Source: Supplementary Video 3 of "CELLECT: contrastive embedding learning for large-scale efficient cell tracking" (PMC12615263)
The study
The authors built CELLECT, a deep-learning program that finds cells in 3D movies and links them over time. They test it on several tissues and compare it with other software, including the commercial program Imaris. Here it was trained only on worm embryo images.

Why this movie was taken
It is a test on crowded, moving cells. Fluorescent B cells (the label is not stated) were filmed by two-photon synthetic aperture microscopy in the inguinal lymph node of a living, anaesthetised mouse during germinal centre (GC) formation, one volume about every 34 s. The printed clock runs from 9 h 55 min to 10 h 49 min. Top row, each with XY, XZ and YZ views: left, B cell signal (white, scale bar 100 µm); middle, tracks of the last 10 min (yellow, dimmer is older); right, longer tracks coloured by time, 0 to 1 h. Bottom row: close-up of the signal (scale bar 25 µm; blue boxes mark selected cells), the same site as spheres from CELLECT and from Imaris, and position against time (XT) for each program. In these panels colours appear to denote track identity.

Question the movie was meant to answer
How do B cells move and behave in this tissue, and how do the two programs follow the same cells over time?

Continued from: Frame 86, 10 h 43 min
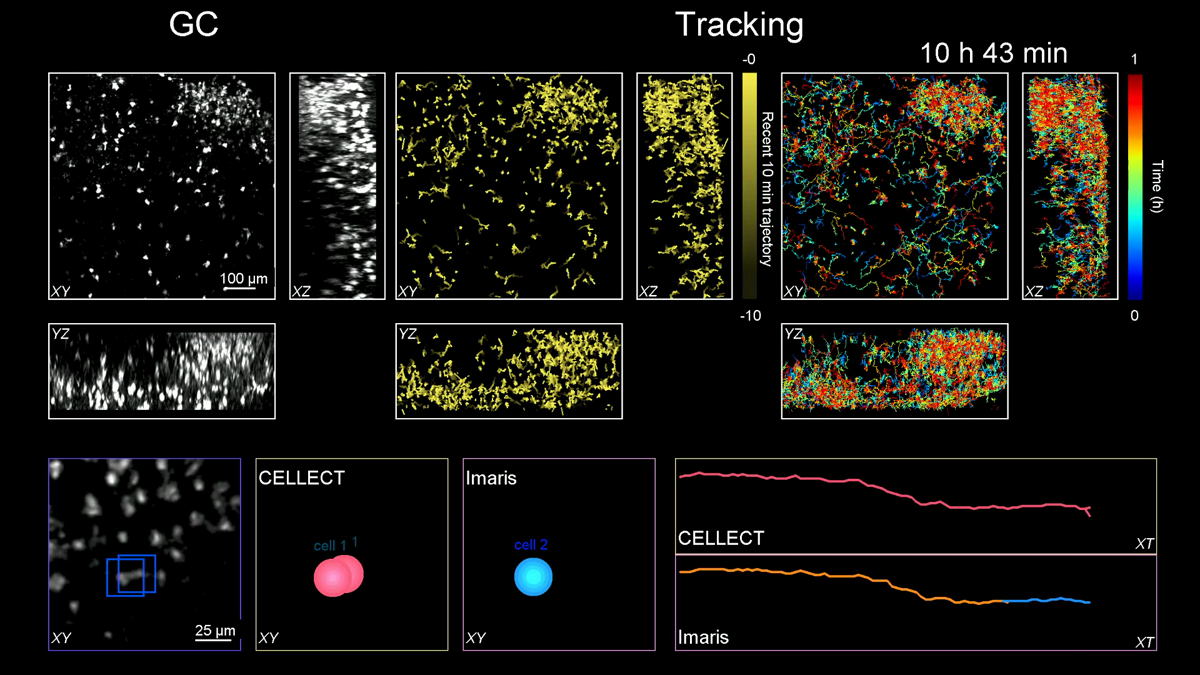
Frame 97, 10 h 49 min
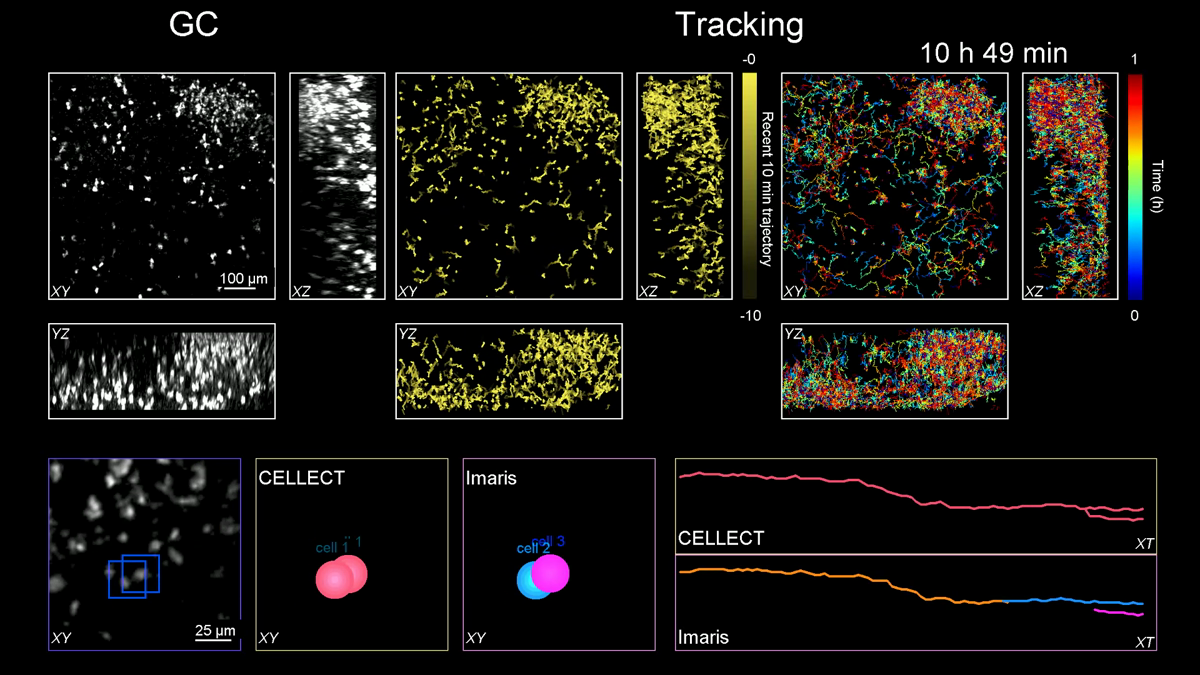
The two lobes resolve into two small, compact bodies, which makes division of cell 1 more likely. The signal between them fades from over half of their brightness to about a fifth, while their centres hold about 12–13 µm apart for some six minutes and the pair shifts only 2–4 µm. A crawling stretch would probably have retracted and a passing neighbour moved on, so cytokinesis fits better. It is still not proved: no chromosome or membrane marker is present, and each body is about as bright as cell 1 was before 10 h 30 min, so two cells that met then and are parting now could look alike. The bodies do not yet crawl apart. In other cells, daughters can stay joined by a thin midbody bridge while they respread and rebuild polarity; the fading band of signal could be such a bridge narrowing or simply blur between close bodies.

CELLECT keeps both bodies as branches of one track, and the branches run nearly parallel. Imaris detects the second body within about a minute, but starts it as an unconnected "cell 3", so what is probably one lineage carries three separate identities.

Across the node, paths keep renewing and the crowded cluster holds its place, so this cell's pause is local and B cell motility lasts throughout the 54-minute recording.

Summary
B cells in lymph nodes search by amoeboid crawling: in other work, CXCL13 draws them into follicles, an actin front advances and myosin II pulls up the rear. Here, labelled B cells form a crowded cluster, with others scattered and mostly deeper. From 9 h 56 min to 10 h 49 min they keep tracing bent, variously directed paths, while the cluster holds its place. Isolated cells followed in projection move at a median of about 4–5 µm/min. This suggests movement with retention, though no cell was clearly followed across the cluster's edge.

Cell 1 shows how variable one cell can be. It wanders slowly until 10 h 4 min, nearly stops in-plane by 10 h 10 min, and resumes in bursts by 10 h 17 min. It then runs about 15 µm in five minutes, ending near 10 h 22 min, backs up, and advances again until 10 h 29 min. It becomes two-lobed around 10 h 31–33 min and closes up by 10 h 36 min. It rounds up around 10 h 38 min, is two-lobed again by 10 h 43 min, and is two bodies by 10 h 49 min, probably through mitosis.

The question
The movie answers this partly. B cells move individually, persistently and with frequent turns, as paths at 10 h 4, 10 h 17 and 10 h 36 min show. In projection, scattered cells end about 18 µm away after five minutes and cluster cells about 10 µm, though crowding and movement in depth make the second figure less certain. The software comparison is clear for one cell only. Until 10 h 29 min both programs record much the same movements, with a changing offset of a few micrometres and some lag in Imaris when the cell is fast. At the first two-lobed stage (10 h 33 min) Imaris briefly shows two cells and then keeps the new "cell 2", while CELLECT keeps one cell but shifts its centre. Imaris later adds an unconnected "cell 3"; CELLECT forks one track, keeping both bodies in one lineage (10 h 43 and 10 h 49 min). With no independent ground truth or division marker, this cannot establish overall accuracy.

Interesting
First, cell 1 is two-lobed twice, ten minutes apart and on different axes, and its signal roughly doubles at the first. One cell could squeeze through a gap and later divide, or a second cell could join it and then leave. Division is favoured by the rounding and the pair that stays put, with moderate confidence; a histone reporter or mosaic two-marker labelling would decide.

Second, the two bodies stay about 12 µm apart for six minutes without crawling away. A midbody bridge may hold them, or they may not yet have repolarised. I am fairly confident that they stay together, not of the cause; a membrane or midbody reporter and longer filming would help.

Third, the cluster keeps its outline while its members move, and they seem to get less far than scattered cells. Confinement cues such as S1PR2 signalling, whose loss loosens germinal centres in other work [PMC13720956], could retain them, or entry and exit could balance. Confidence is moderate for stability, low for mechanism. Photoconverting the cluster and counting leavers, with and without S1PR2, would separate these, and zone markers would show whether it is a germinal centre.

